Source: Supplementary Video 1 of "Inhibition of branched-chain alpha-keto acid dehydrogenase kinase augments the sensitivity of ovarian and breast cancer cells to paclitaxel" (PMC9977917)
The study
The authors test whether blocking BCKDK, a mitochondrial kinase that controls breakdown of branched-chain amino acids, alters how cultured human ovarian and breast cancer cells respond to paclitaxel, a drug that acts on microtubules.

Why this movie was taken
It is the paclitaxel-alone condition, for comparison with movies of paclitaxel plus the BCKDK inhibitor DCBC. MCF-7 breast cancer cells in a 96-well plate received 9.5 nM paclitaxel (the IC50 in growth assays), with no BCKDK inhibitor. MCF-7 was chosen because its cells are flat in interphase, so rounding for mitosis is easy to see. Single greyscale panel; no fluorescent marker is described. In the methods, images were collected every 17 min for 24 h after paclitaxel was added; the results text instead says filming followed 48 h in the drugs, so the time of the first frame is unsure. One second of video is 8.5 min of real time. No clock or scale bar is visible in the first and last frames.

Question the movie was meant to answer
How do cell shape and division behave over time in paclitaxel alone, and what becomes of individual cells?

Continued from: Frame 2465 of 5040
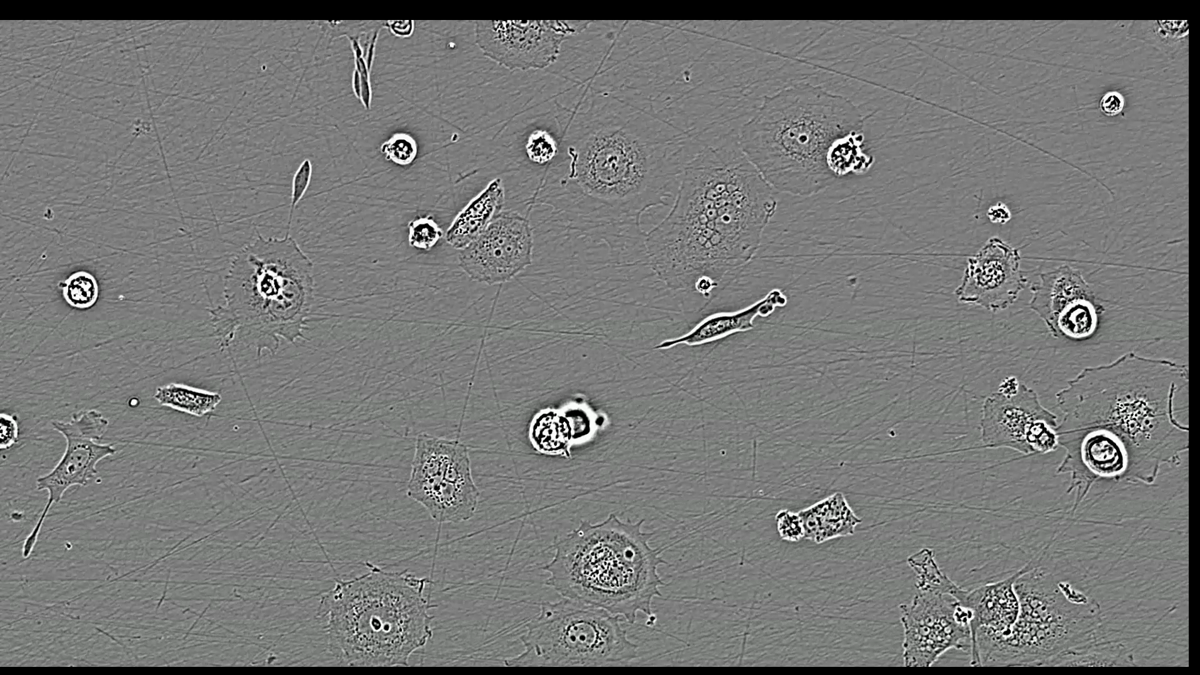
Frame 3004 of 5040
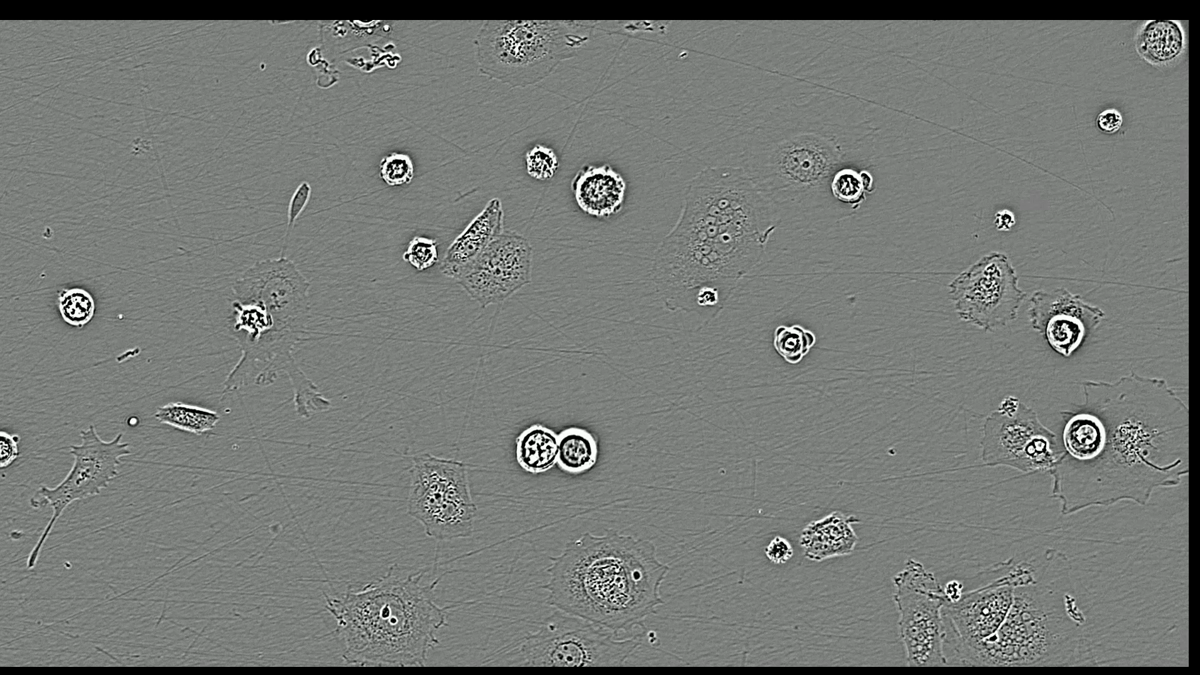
A flat interphase cell now rounds up in full view, the clearest likely mitotic entry so far. Beside an upper compact cell, it holds a broad, thin shape for well over an hour, then becomes a large sphere within one 17 min exposure step, losing its visible central nucleus. Spiky projections, probably retraction fibres, surround it as adhesions release and cortical actomyosin stiffens. Paclitaxel does not prevent this step; its expected effect comes later, at chromosome attachment. The sphere is nearly twice as wide as the compact arrowed cells, which are therefore small for rounded mitotic cells here. It remains undivided about 50 minutes on, still too soon to call arrest.

The tapered central cell reorients its bulb, then contracts into a compact, lobed body. This resembles the round, blebbing form it held for hours before it stretched out, so retraction fits at least as well as early death, and better than ordinary mitotic rounding.

The touching pair stays round, losing its blebs. The upper-right body also becomes smoother, so its ragged surface was not evidence of dying. The small lower-right body separates from its angular neighbour, without a visible furrow.

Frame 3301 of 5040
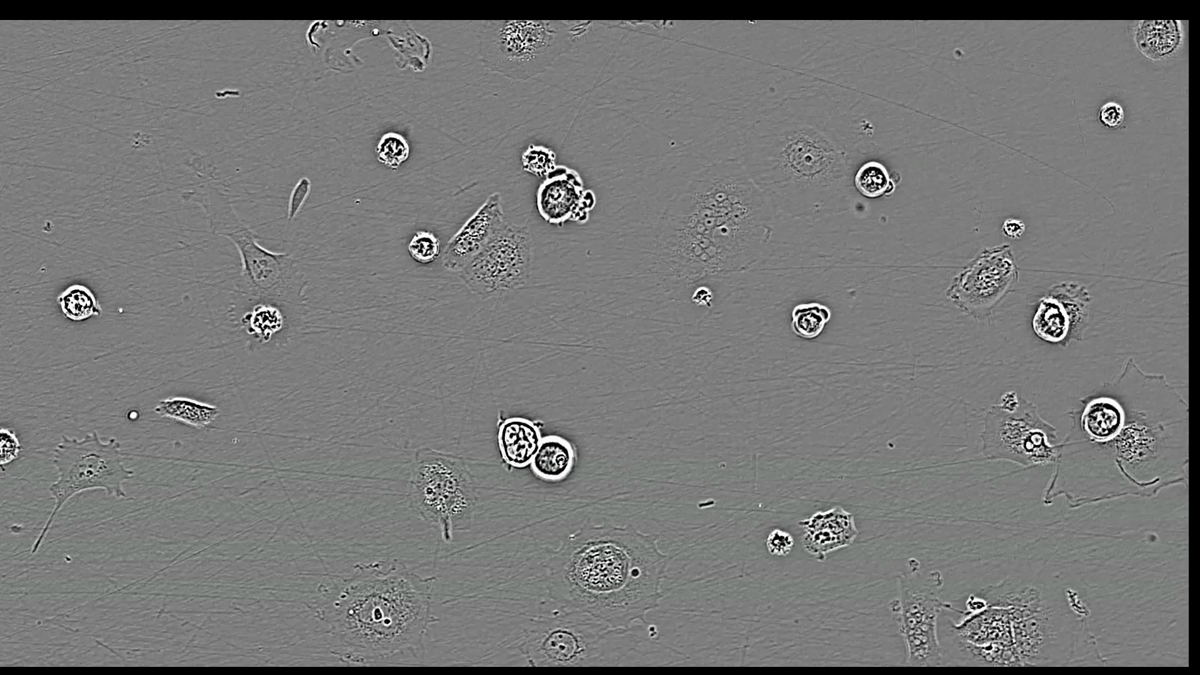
The newly rounded sphere beside the upper compact cell is now losing its even, tense cortex without dividing. It stays round for more than two hours after rounding up, longer than most normal mitoses, which begins to support paclitaxel-prolonged mitosis. In roughly the last half hour, blebs appear on one side and enlarge into clusters as it shifts against its neighbour. This could be early death in mitosis or a disordered attempt to exit, since cortical blebbing also accompanies anaphase, but I see no furrow.

The left spread cell reverses its polarity: it extends a thin lamella away from the ragged body, then withdraws its opposite, ruffled process within about two exposure steps, so that body ends up at its trailing end.

The touching pair pivot around each other, undivided. The coarse member becomes oval with small projections, perhaps re-adhering again. The upper-right body sends out a long bulb and retracts it, so its cortex still remodels, though dying cells can do this too. The lobed central body has not respread after more than two hours, but it held a similar rounded form for over five hours before it first stretched out, so this alone does not favour decline.

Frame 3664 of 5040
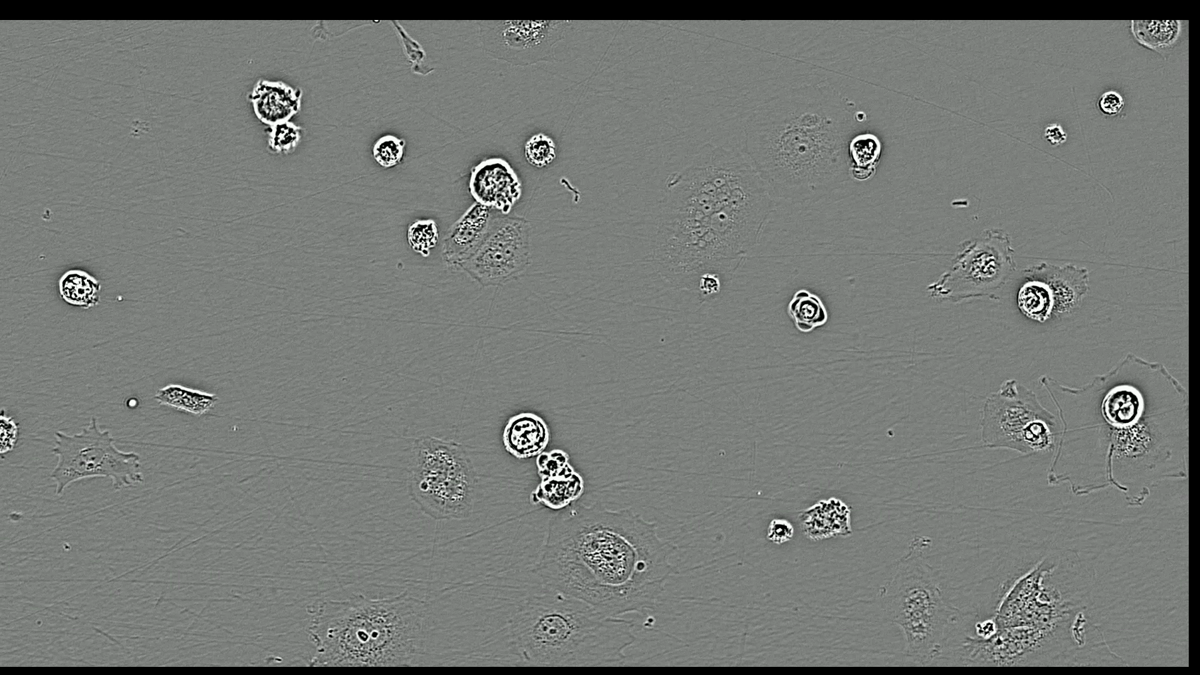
A cell held round beside its partner now loses its shape, the strongest sign yet of a fate after long rounding. The smoother member of the touching pair, round for over ten hours if I have followed it correctly, buds blebs and then becomes unequal lobes in roughly half an hour: one large granular lobe, with a crown of smaller ones set off from it by a notch. That notch could be an uneven cleavage furrow, which would mean a disordered or multipolar mitotic exit. Death during prolonged mitosis, as survival proteins such as MCL1 run down (PMC4868679), could look similar, and re-spreading lobes would favour exit. Its coarse partner becomes round again, so I was wrong to suspect re-adhesion.

The sphere near the upper compact cell largely resorbs its bleb clusters, keeping some on the side facing its elongated neighbour, and stays undivided about four hours after rounding. Those blebs were therefore not early death, and prolonged mitosis is better supported.

The left spread cell contracts and rounds within about one exposure step, carrying its ragged body with it. This may be mitotic entry, though its later rough outline leaves collapse possible. At far left, a flat cell withdraws its long tail, so interphase contractility persists.

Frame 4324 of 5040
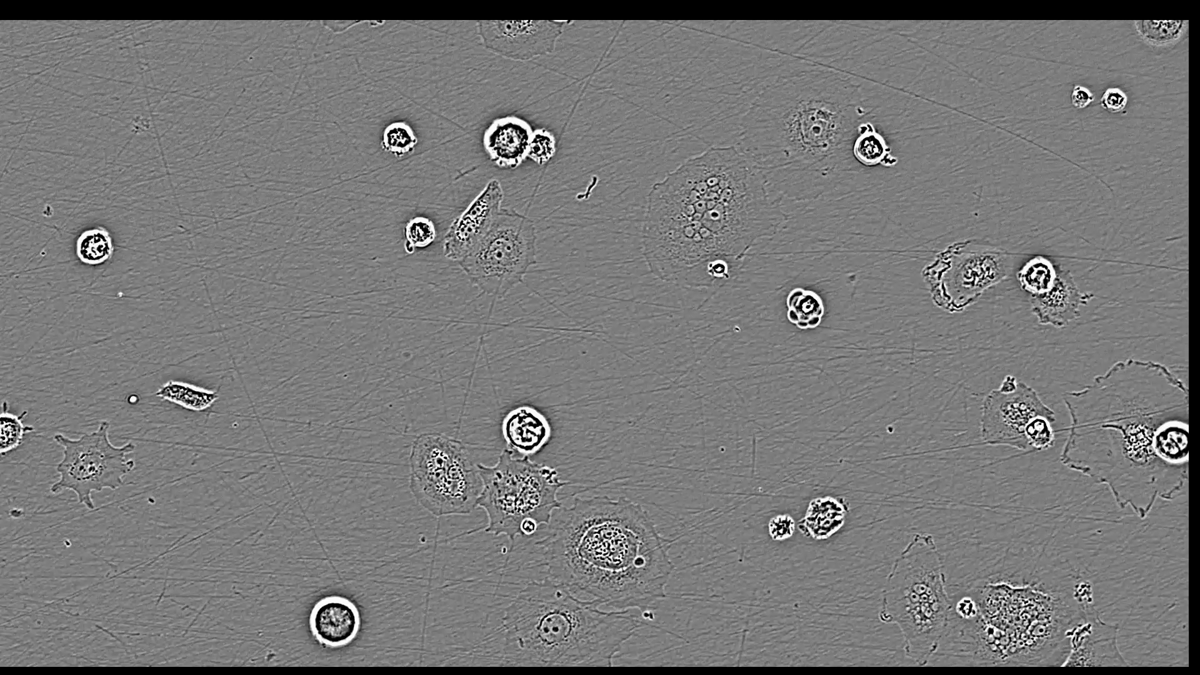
The lobed member of the touching pair starts to divide, then undoes it. Its lobes resolve within one exposure step into a rounded body joined at a narrow waist to a blebbed cluster. The cluster flattens into a thin, spread cell with a small round body beside it, and by about 18 h a clear gap separates it from the rounded body. One step later there is a single coarse, irregular outline, which spreads over the next hour into one granular cell with pointed edges, the small body still on it. This fits reversed cytokinesis: the furrow cuts in, but a link too thin to see probably persists and the halves merge, although one spreading over the other is possible. In other work, multipolar divisions often fail cytokinesis in part (PMC10602348). The merged cell is probably polyploid. Its partner remains round.

Another cell probably enters mitosis. The flat cell at the lower left pulls in its margins, domes up and becomes a smooth, large sphere, within about two exposure steps.

The sphere near the upper compact cell releases its elongated neighbour and touches that compact cell, undivided about seven hours after rounding, which strengthens the case for prolonged arrest. The rounded left cell drifts to the upper edge of view, where the visible part stays round.

The broad upper-central cell shows several rounded compartments, possibly multiple nuclei from an earlier failed mitosis.

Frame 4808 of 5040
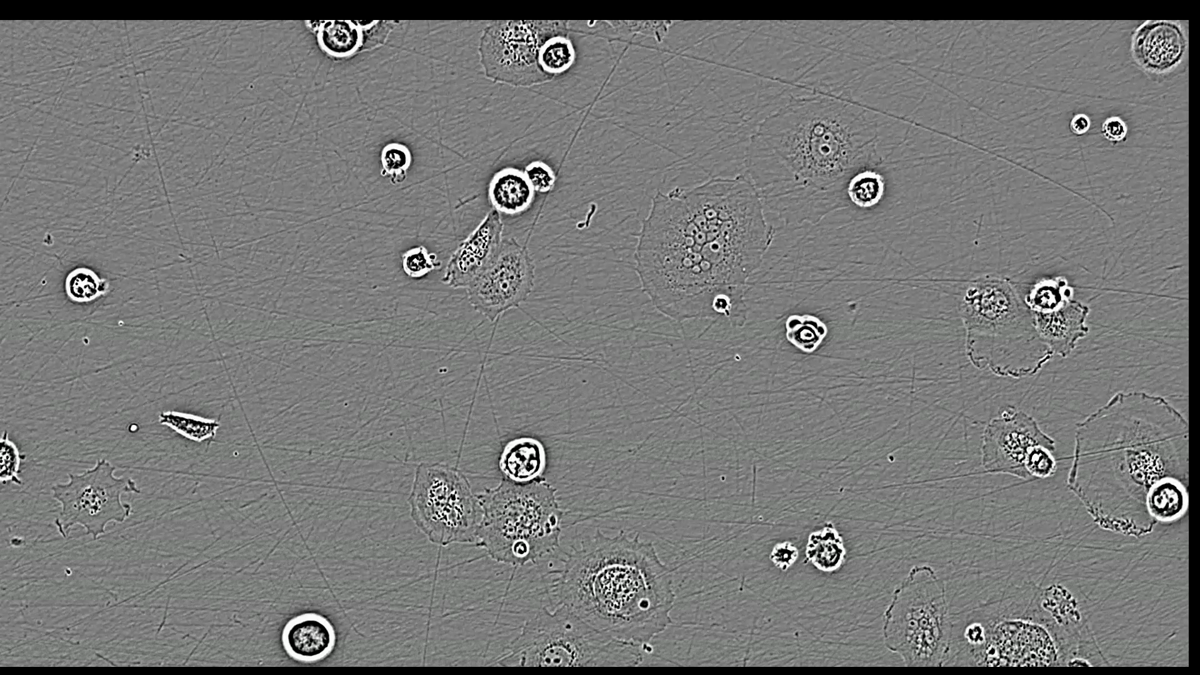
The merged cell of the touching pair keeps its flat, granular form for another two hours and loses its sharpest points. This supports a lasting return to interphase as one undivided cell, unlike its partner's earlier spreading, which reversed within about an hour. That partner stays round with coarse, shifting clumps inside, so it may be arrested or dying.

The sphere near the upper compact cell swings back into contact with the elongated neighbour's tip. It is undivided about nine hours after rounding, which fits a checkpoint paclitaxel keeps unsatisfied. The lower-left sphere is round for roughly two to three hours, now past a typical mitosis; for a single exposure it bulges into two unequal lobes, then is single again. That could be a large bleb, a failed cleavage or a passing body. The rounded left cell stays at the upper edge, still a single sphere about six hours after rounding.

At the right, a ruffled cell spreads a thin lamella on a new side, leaving its nucleus toward the rear, so its polarity still turns over in paclitaxel. The body on the upper-right flat cell, the rightmost arrowed cell, loses its blebs, again showing that blebbing does not commit a cell to death.

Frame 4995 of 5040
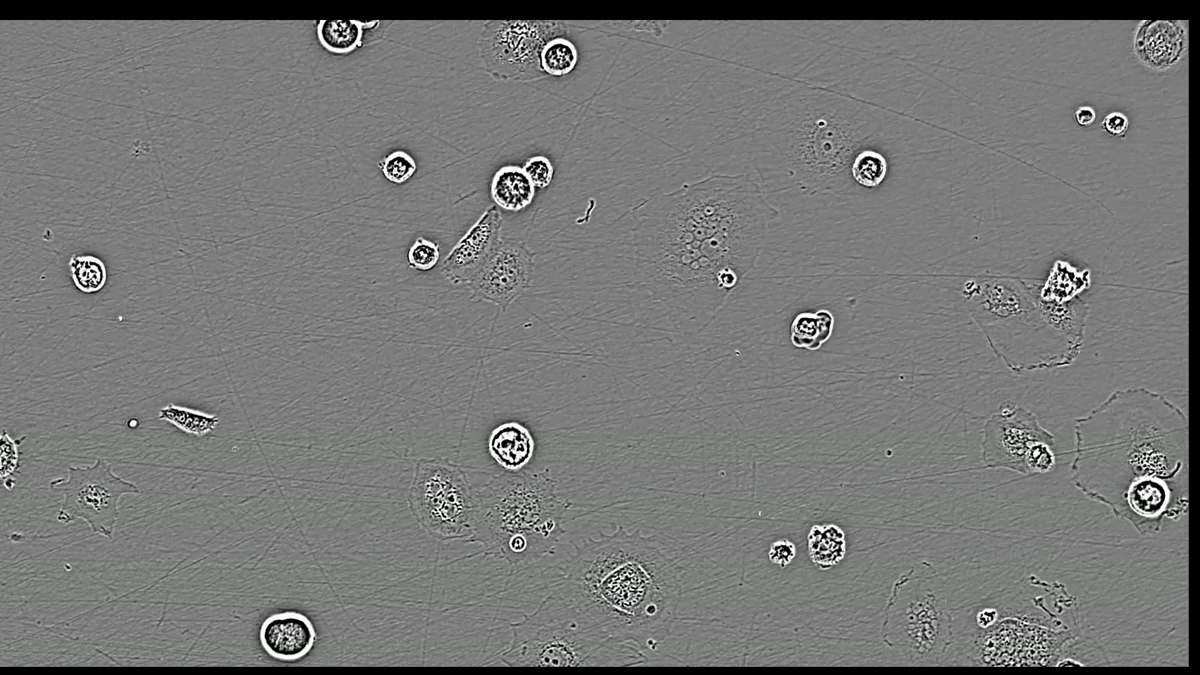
A round cell lying on the ruffled pair at the right loses its round shape. It blebs, then breaks into lobes, and within about 50 minutes becomes an angular, ragged mass. This could be death or disordered mitotic exit, and the touching-pair cell respread after a similar lobed phase, so I would not call it dead. At the lower right, a small granular body, far smaller than a whole cell, thins further into a ragged scrap, more like a fragment breaking down than a cell respreading.

The sphere near the upper compact cell remains undivided about ten hours after rounding, and the lower-left sphere still shows no cleavage, consistent with paclitaxel keeping the spindle checkpoint active. The coarse partner of the merged cell comes off its flat neighbour yet stays round, while the merged cell remains flat, so two cells in the same drug still follow different fates. The compact arrowed cells near the spread pair shed or resorb their blebs without flattening, leaving viability unresolved. The broad cells' fainter margins are probably a focus change, not retraction.

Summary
MCF-7 cells normally round up, build a spindle from dynamic microtubules, divide and flatten again. Paclitaxel stabilises microtubules, and other work shows that this can keep the spindle checkpoint active. The population is already sparse at frame 1, mixing very broad flat cells with round ones. Motility persists throughout as flat cells repolarise and remake their margins. A rounded cell near the lower right breaks into unequal lobes at about 4 h and then into several bodies, probably an irregular division. A flat cell becomes a sphere near 13.3 h, blebs around 15.6 h, recovers, and stays undivided at 23.6 h. The large arrowed cell stays round to the end except for about an hour of spreading near 9–10 h. Its neighbour rounds at about 4.5 h, becomes lobed near 17 h, separates into a round and a flat part by about 18 h, then merges again and is one flat cell by 20 h. Another cell rounds at the lower left around 20 h and shows no cleavage. The four compact arrowed cells neither flatten lastingly nor clearly fragment.

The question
The movie answers this partly. In paclitaxel alone, cells still round up but stay round for hours, and I saw no clear, ordinary division into two lasting daughters. Frames 3004 to 4995 best show rounding followed by about ten undivided hours; frames 3664 to 4324 show a cell that begins to divide, reverses and returns to a single flat state. Death is less certain: ragged bodies appear, as in frame 4995, but earlier cells recovered from similar shapes. Without spindle, DNA or death markers, arrest and dying often look alike. Few cells could be followed, some identities overlap, and this movie cannot show what BCKDK inhibition changes.

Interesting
Blebbing and lobing were reversible: the upper sphere resorbed its blebs, and the pair's lobed cell respread. Arrested cells may tolerate strong cortical contractility, so shape alone may overcount death. I am fairly sure of the recovery, not its cause. Caspase and membrane-integrity reporters, with a myosin inhibitor, would test this.

Cells held in the round state diverged in the same drug: one attempted cytokinesis, reversed it and flattened, while its partner stayed round. In other work, slippage and death run as independent pathways whose timing varies between cells (PMC3006339), and multipolar divisions often fail cytokinesis (PMC10602348). Either could explain the difference. Confidence is moderate, because the pair overlapped. Cyclin B, DNA and midbody reporters would test this and whether the flat cell is polyploid.

Round bodies stayed for hours on or inside flat cells; the one at the broad right-edge cell held an inner body from the first frame and showed two compartments in one rim at about 8–10 h. This could be entosis, known in MCF-7 cells deprived of matrix (PMC12524069), or simple overlap. Confidence is low. Confocal imaging of mixed, differently labelled cells, with ROCK inhibition, would distinguish these.

